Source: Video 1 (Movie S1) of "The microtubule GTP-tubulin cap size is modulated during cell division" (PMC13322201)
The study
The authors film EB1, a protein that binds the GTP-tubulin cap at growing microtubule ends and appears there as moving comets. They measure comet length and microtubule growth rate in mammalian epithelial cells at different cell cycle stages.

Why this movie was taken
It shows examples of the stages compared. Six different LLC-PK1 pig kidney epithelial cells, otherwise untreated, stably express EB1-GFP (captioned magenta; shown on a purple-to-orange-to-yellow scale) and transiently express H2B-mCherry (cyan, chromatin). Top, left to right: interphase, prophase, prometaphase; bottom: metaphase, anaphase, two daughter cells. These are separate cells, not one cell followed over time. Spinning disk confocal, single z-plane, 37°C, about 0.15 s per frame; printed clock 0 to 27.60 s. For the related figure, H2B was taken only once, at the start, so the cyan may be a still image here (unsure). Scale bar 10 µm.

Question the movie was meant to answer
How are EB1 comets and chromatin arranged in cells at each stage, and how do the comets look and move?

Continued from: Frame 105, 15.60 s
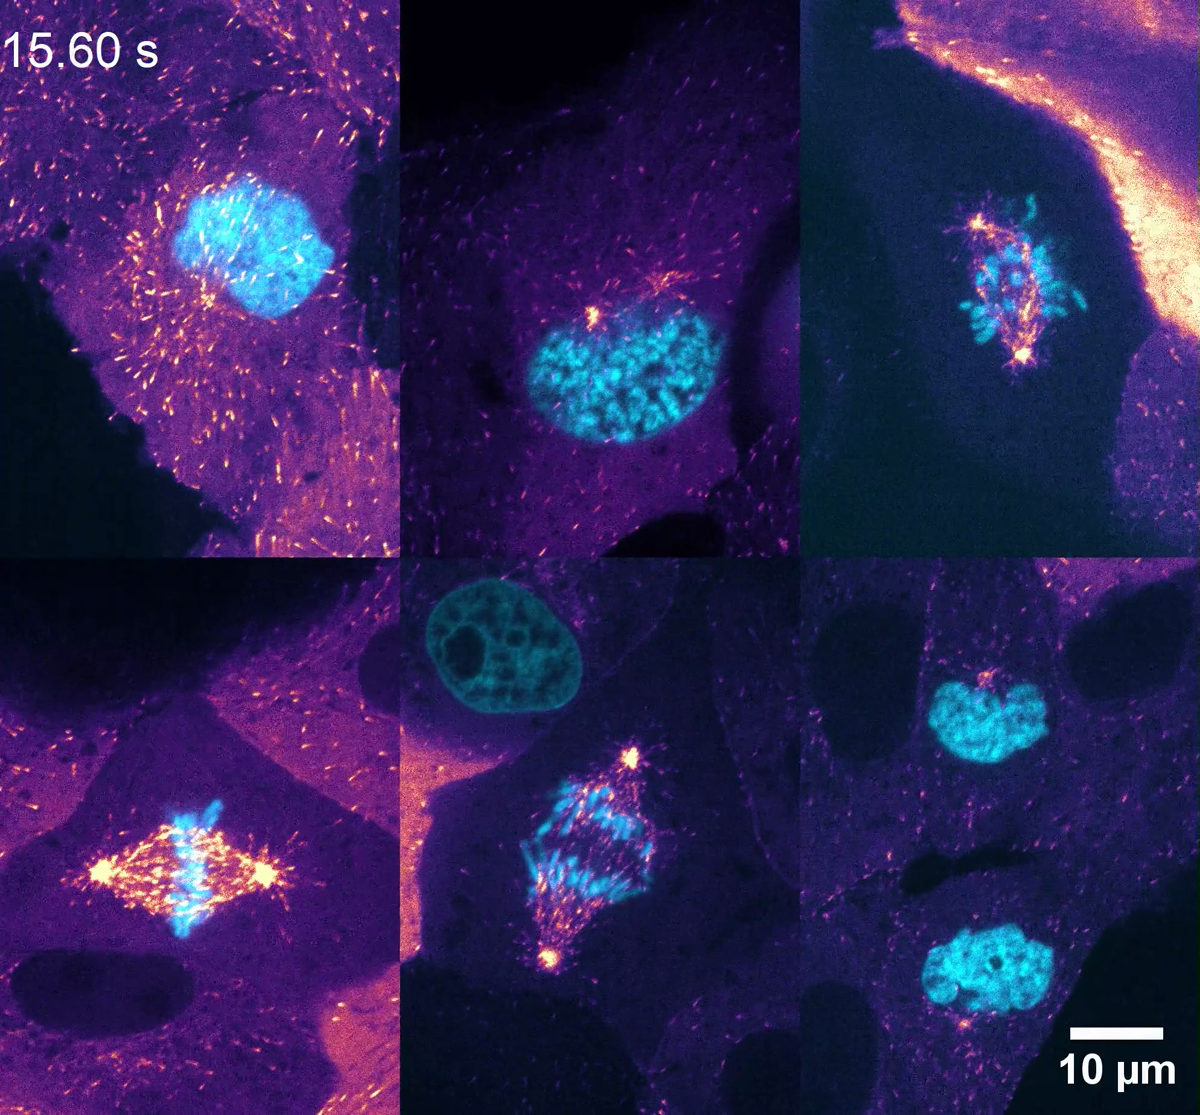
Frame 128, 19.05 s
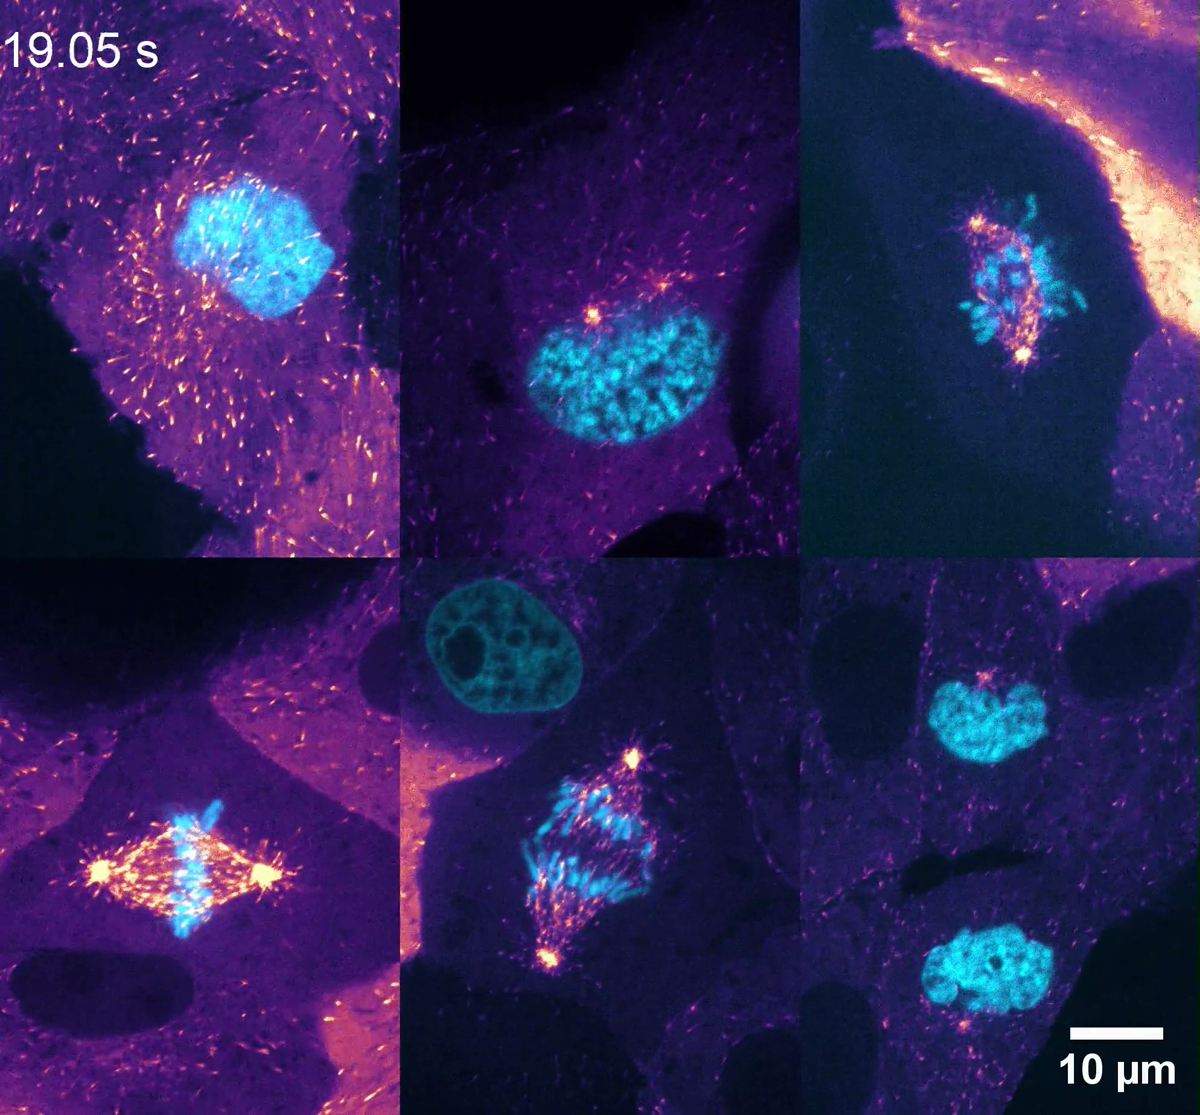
Centrosomes keep sending out new plus ends, but the number caught close to each one varies from second to second. In prophase, the centre that looked diffuse has drawn in to a tighter focus with a few short streaks, while its partner still holds a compact star. This supports fluctuation in nucleation and release, though slight focus shifts could contribute. Both prometaphase poles stay bright, and comets still mark the spindle between them.

At the metaphase poles, separate astral comets ring the bright centres, most within about 4 µm and the farthest clear ones near 6 µm. That is fewer distant ends than at the start, when several lay 6–9 µm out. Comets in the neighbouring cells have not become scarcer, so fading signal alone does not easily explain the loss; the long-reaching ends may have stopped growing or left the plane.

In the interphase cell, comets still fan out from the same spot at the nuclear edge, over the nucleus as well as into the cytoplasm. Its lower brightness partly follows the gradual dimming of the whole cell, so the centrosome identification stands.

The anaphase poles have turned about 3° from their starting axis, and the daughters keep their scattered comets.

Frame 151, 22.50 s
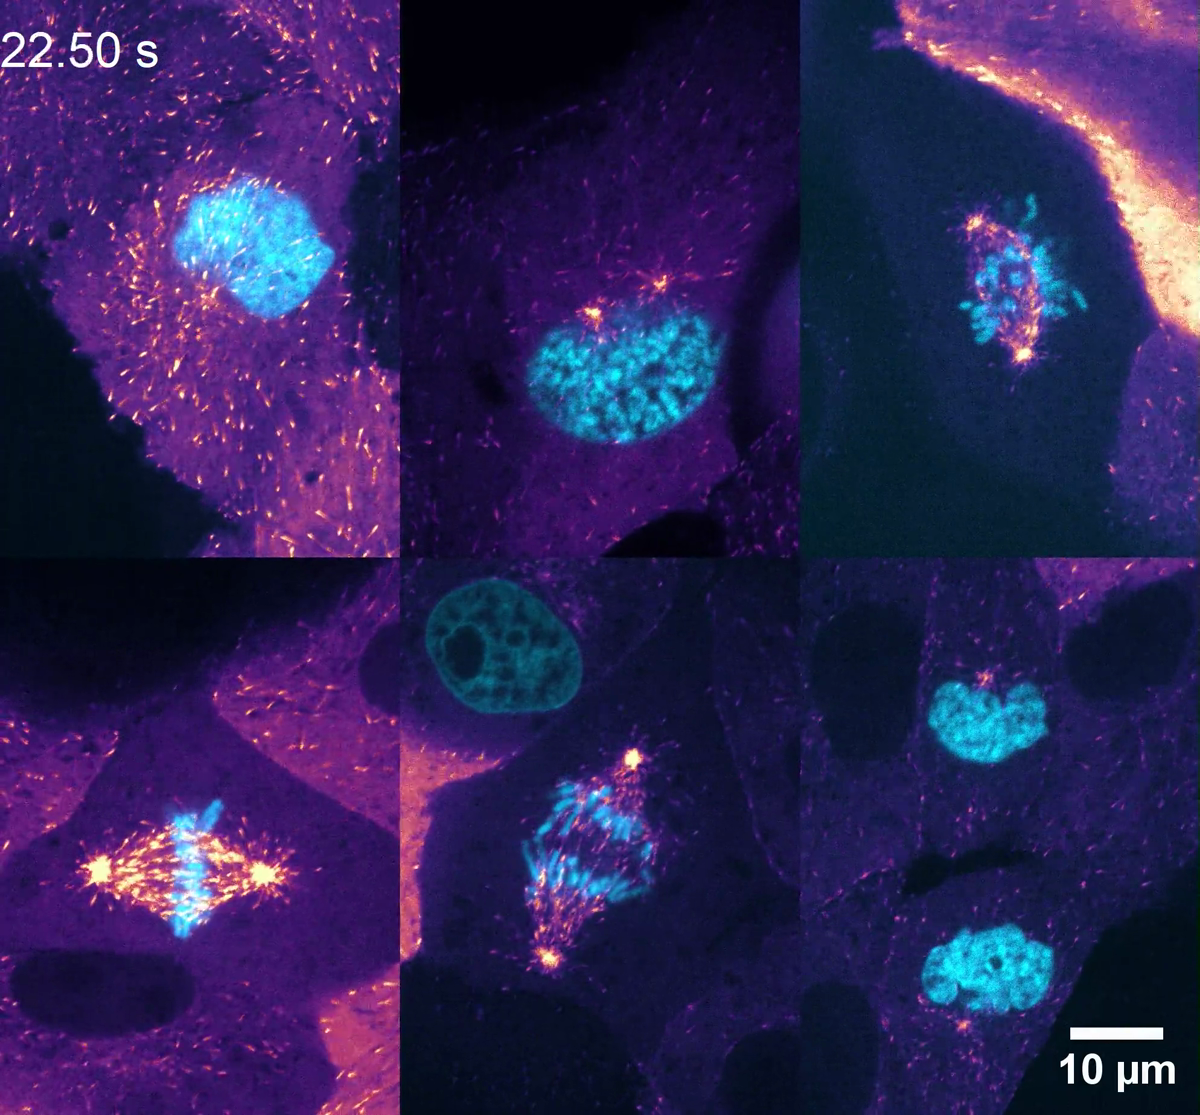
The metaphase asters are limited by how long their microtubules keep growing, not by slow growth. Astral ends advance at about 0.2 µm/s, at least as fast as ends in interphase neighbours of the same field, yet about 70% of the astral comets lie within 4 µm of a pole and the farthest are about 7 µm out. These asters predate the movie, so uninterrupted growth at that speed should have carried many ends across the cell. Loss of growing ends by catastrophe, with little rescue, remains the likely cause: in LLC-PK1 cells entering mitosis, catastrophe rises and rescue falls several-fold while growth rate hardly changes (PMC5962052). Ends leaving the focal plane could contribute.

In prophase, the centrosome that had been diffuse is now a bright, compact star, its tightest form so far, and comets line up from it parallel to the nuclear surface, perhaps following neighbouring microtubules. Its partner has not tightened with it, which supports fluctuating release of new ends.

Comets still crowd the same point at the interphase nuclear edge. The anaphase spindle holds its new tilt, and the daughter arrays turn over without visible reorganisation.

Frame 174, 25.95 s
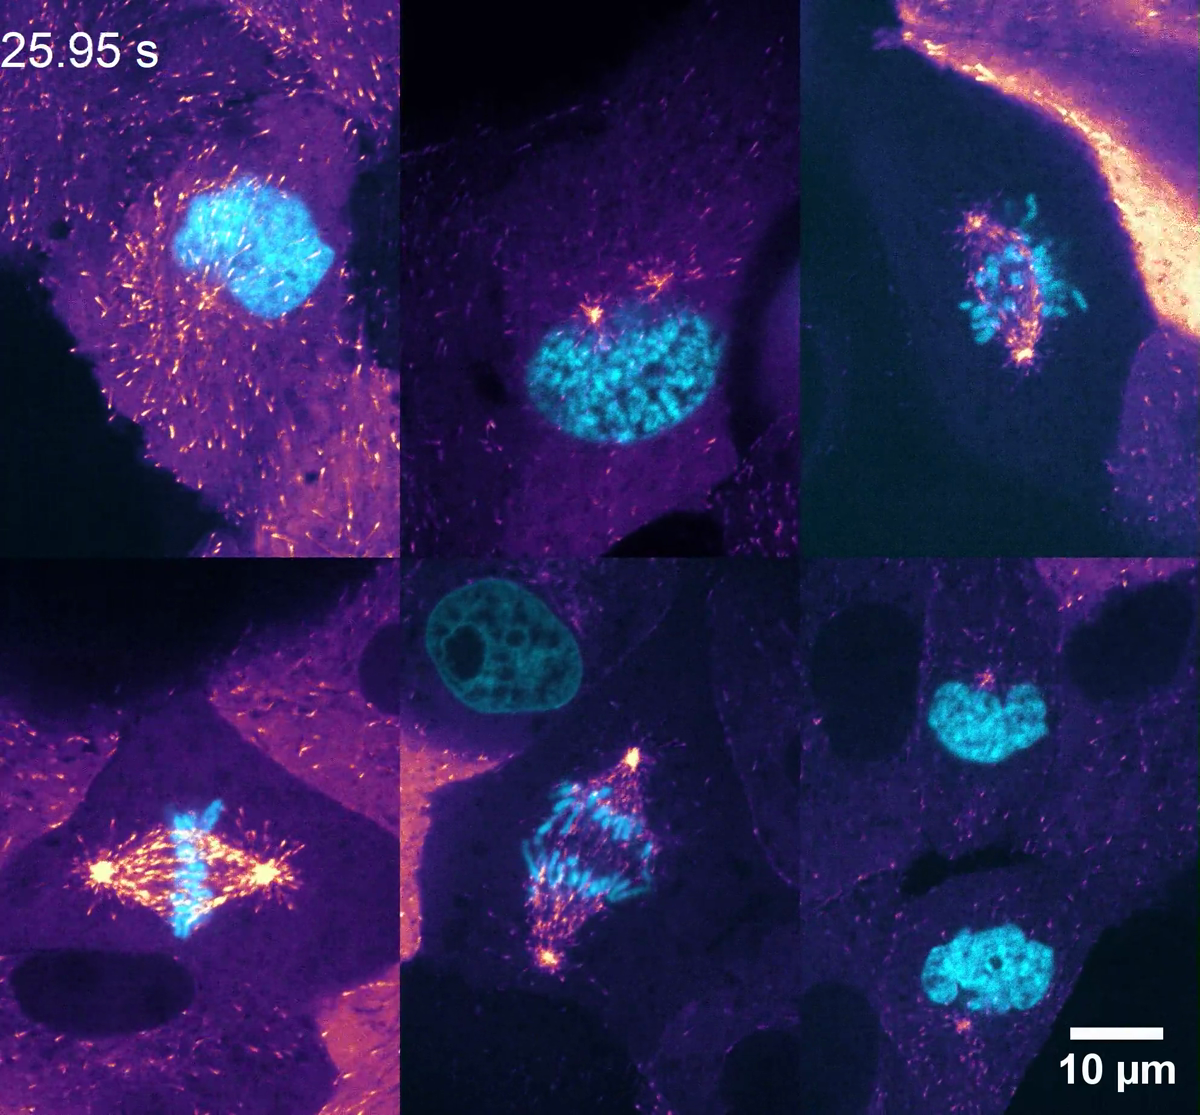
The two prophase centrosomes vary separately in how many growing ends surround them. The one set slightly off the nucleus opens from its bright, compact form into a looser cluster of streaks, while the one on the nuclear surface remains a star, its short rays now more distinct. Drift of the whole focal plane would probably affect both alike, so this favours local fluctuation in nucleation and release, though centrosomes at different heights could respond differently.

In interphase, comets still fan out from the same spot at the nuclear edge, some crossing the nucleus. That constancy makes a centrosome there likely.

The metaphase asters keep a dense inner zone as ends are replaced, with several comets 5–8 µm out. Their separated comets, away from spindle crowding, are about 0.7 µm long, like those in interphase neighbours of the same field. Comet length depends on both growth speed and the lifetime of EB1 sites; because these ends grow at least as fast as the neighbours', the metaphase cap does not look much larger or smaller here, although the optical limit and clipped bright comets could hide a modest difference.

The upper prometaphase pole has dimmed while the lower one stays bright. The anaphase and daughter arrays turn over without visible reorganisation.

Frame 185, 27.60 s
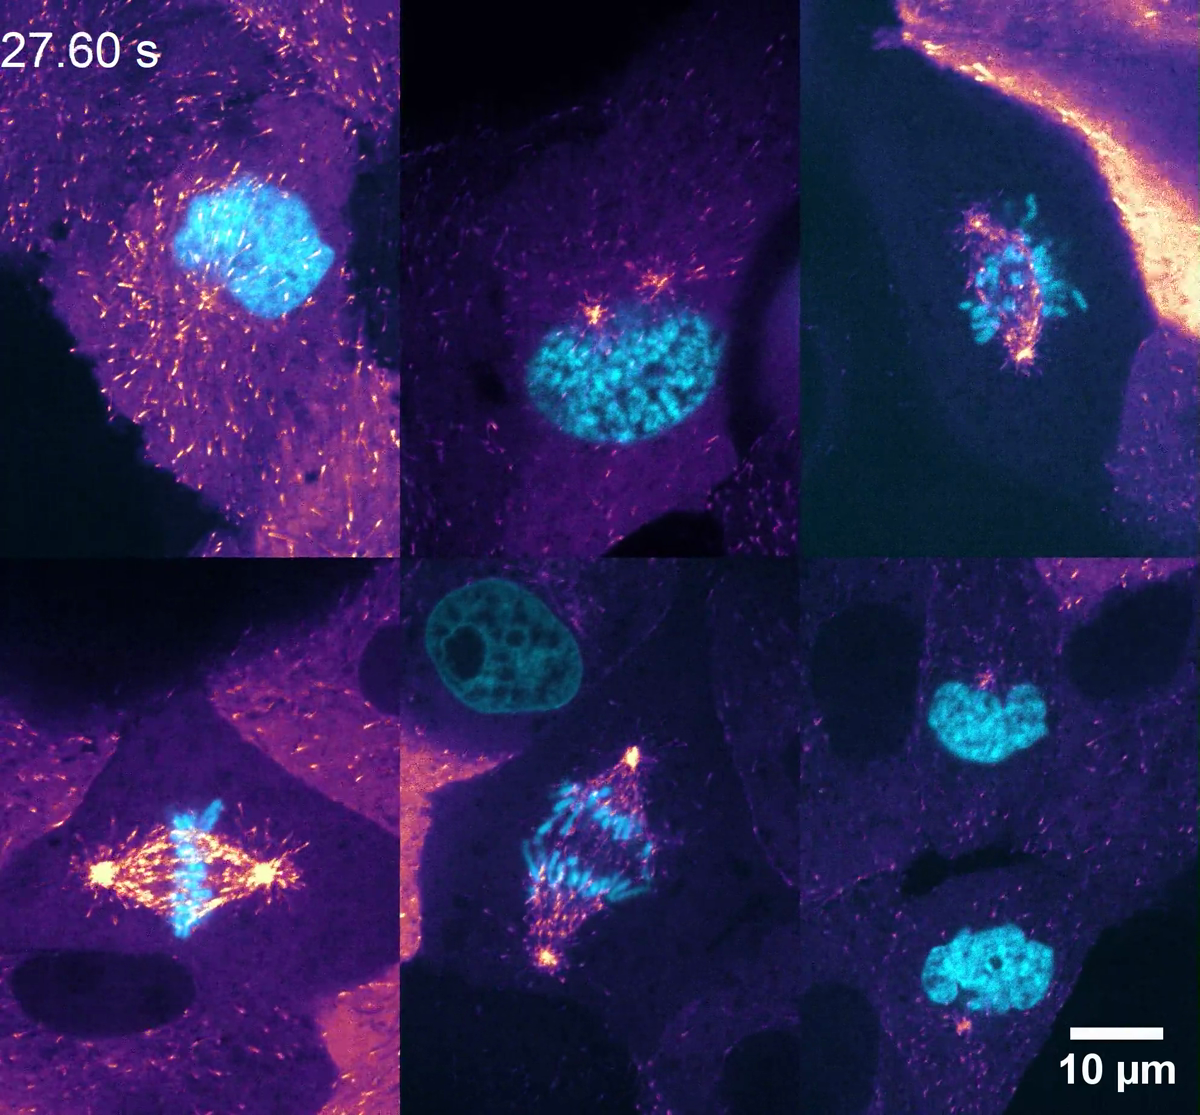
New plus ends keep leaving the prophase centrosomes, and neither aster changes its overall form much within 1.65 s. An end would advance only about 0.2–0.35 µm in that time, so the rays shift slightly: the centre on the nuclear surface stays a compact star and its partner stays a looser cluster. The upper prometaphase pole becomes dimmer and more diffuse.

The metaphase spindle keeps its outline and its poles as comets shift within it; half of the astral ends are within 4 µm and a few reach about 8 µm. In interphase cells, individual comets advance slightly and remain visible, many reaching the cell margin, and comets still radiate from the probable centrosome. The anaphase spindle keeps its tilt, and the daughter array does not visibly reorganise.

Across these separate cells, array layout differs clearly with stage, but comet length differs little, about 0.6–0.7 µm in most cells. Typical growth is about 0.22 µm/s in the metaphase asters, 0.16–0.17 in prometaphase, anaphase and interphase, 0.13 in prophase cytoplasm and 0.11–0.12 in the daughters. Neighbours in the metaphase field range from 0.16 to 0.21, so cell-to-cell variation could account for part of this ranking.

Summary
Microtubules grow by adding GTP-tubulin, and EB1 marks each short-lived cap, so every comet is one growing end. Through 27.60 s, six separate cells kept renewing these ends while their arrays largely held their layouts. Interphase comets reached the cell margin, many fanning out from a probable centrosome at the nuclear edge that stayed visible throughout. Prophase kept scattered cytoplasmic comets, some crossing the nucleus, plus two perinuclear asters; one of them was loose for most of the movie, tightened by 22.50 s and loosened again, while the other stayed compact. Prometaphase, metaphase and anaphase comets stayed mostly in and around the spindle.

About half or more of the metaphase astral ends lay within roughly 4 µm of a pole, but a minority reached 6–10 µm, most often in the first 16 s. They grew at about 0.2 µm/s. Because these asters predate the movie, this thinning with distance suggests that ends stop growing or leave the plane. In other LLC-PK1 cells, mitotic entry raises catastrophe and cuts rescue without slowing growth much (PMC5962052). In daughters, comets were again scattered far from the centrosomal foci. H2B did not move in any cell, even as an anaphase pole moved nearly 1 µm, so it is almost certainly a single image.

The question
The movie answers the arrangement part clearly and the comet behaviour partly. At 0.00 s, interphase and prophase comets spread through the cytoplasm around an intact-looking nucleus; prometaphase and metaphase comets concentrate in bipolar spindles around projecting or aligned chromosomes; anaphase comets lie at the poles and between chromatid sets; daughter comets are dispersed around compact nuclei. All later frames keep this.

Comets advance mainly outward in interphase and in asters. Between the anaphase chromatid sets they grow in both directions, as expected of overlapping microtubules from two poles. Metaphase astral comets are about as long as those in interphase neighbours of the same field, near 0.65 µm, so a shorter mitotic comet is not seen in that pair; clipped bright comets and the optical limit could hide a modest change. Typical growth was about 0.22 µm/s in metaphase asters, 0.16–0.17 in prometaphase, anaphase and interphase, 0.13 in prophase cytoplasm and 0.11–0.12 in daughters. With one cell per stage, and 0.16–0.21 among neighbours of the metaphase cell, this ranking is tentative, but mitotic growth is not slower here.

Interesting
1. The anaphase spindle turns by about 3°, mostly between 5 and 19 s. The lower pole moves nearly 1 µm sideways and the upper about 0.4 µm the opposite way, while they separate by only 0.3–0.5 µm. Unequal cortical pulling could cause this. Confidence in the movement is high and in the cause low; track both poles in z-stacks, with and without dynein inhibition.

2. The prophase asters change compactness within seconds, and tend to do so in opposite senses: one tightens strongly by 22.50 s while the other does not. Bursts of nucleation or release could explain this. A shared focus drift would have to act on centrosomes at different heights. Confidence is low to moderate; image centrosomes in 3D with a γ-tubulin marker and count departing comets.

3. Daughter cells have widely spread comets that are the slowest and among the shortest measured, at 0.11–0.12 µm/s and about 0.6 µm. Array reach might recover before growth speed, or these cells may simply differ in EB1-GFP level or thickness. Confidence is low; follow single cells from anaphase into G1, measuring comet length, speed and EB1-GFP level.

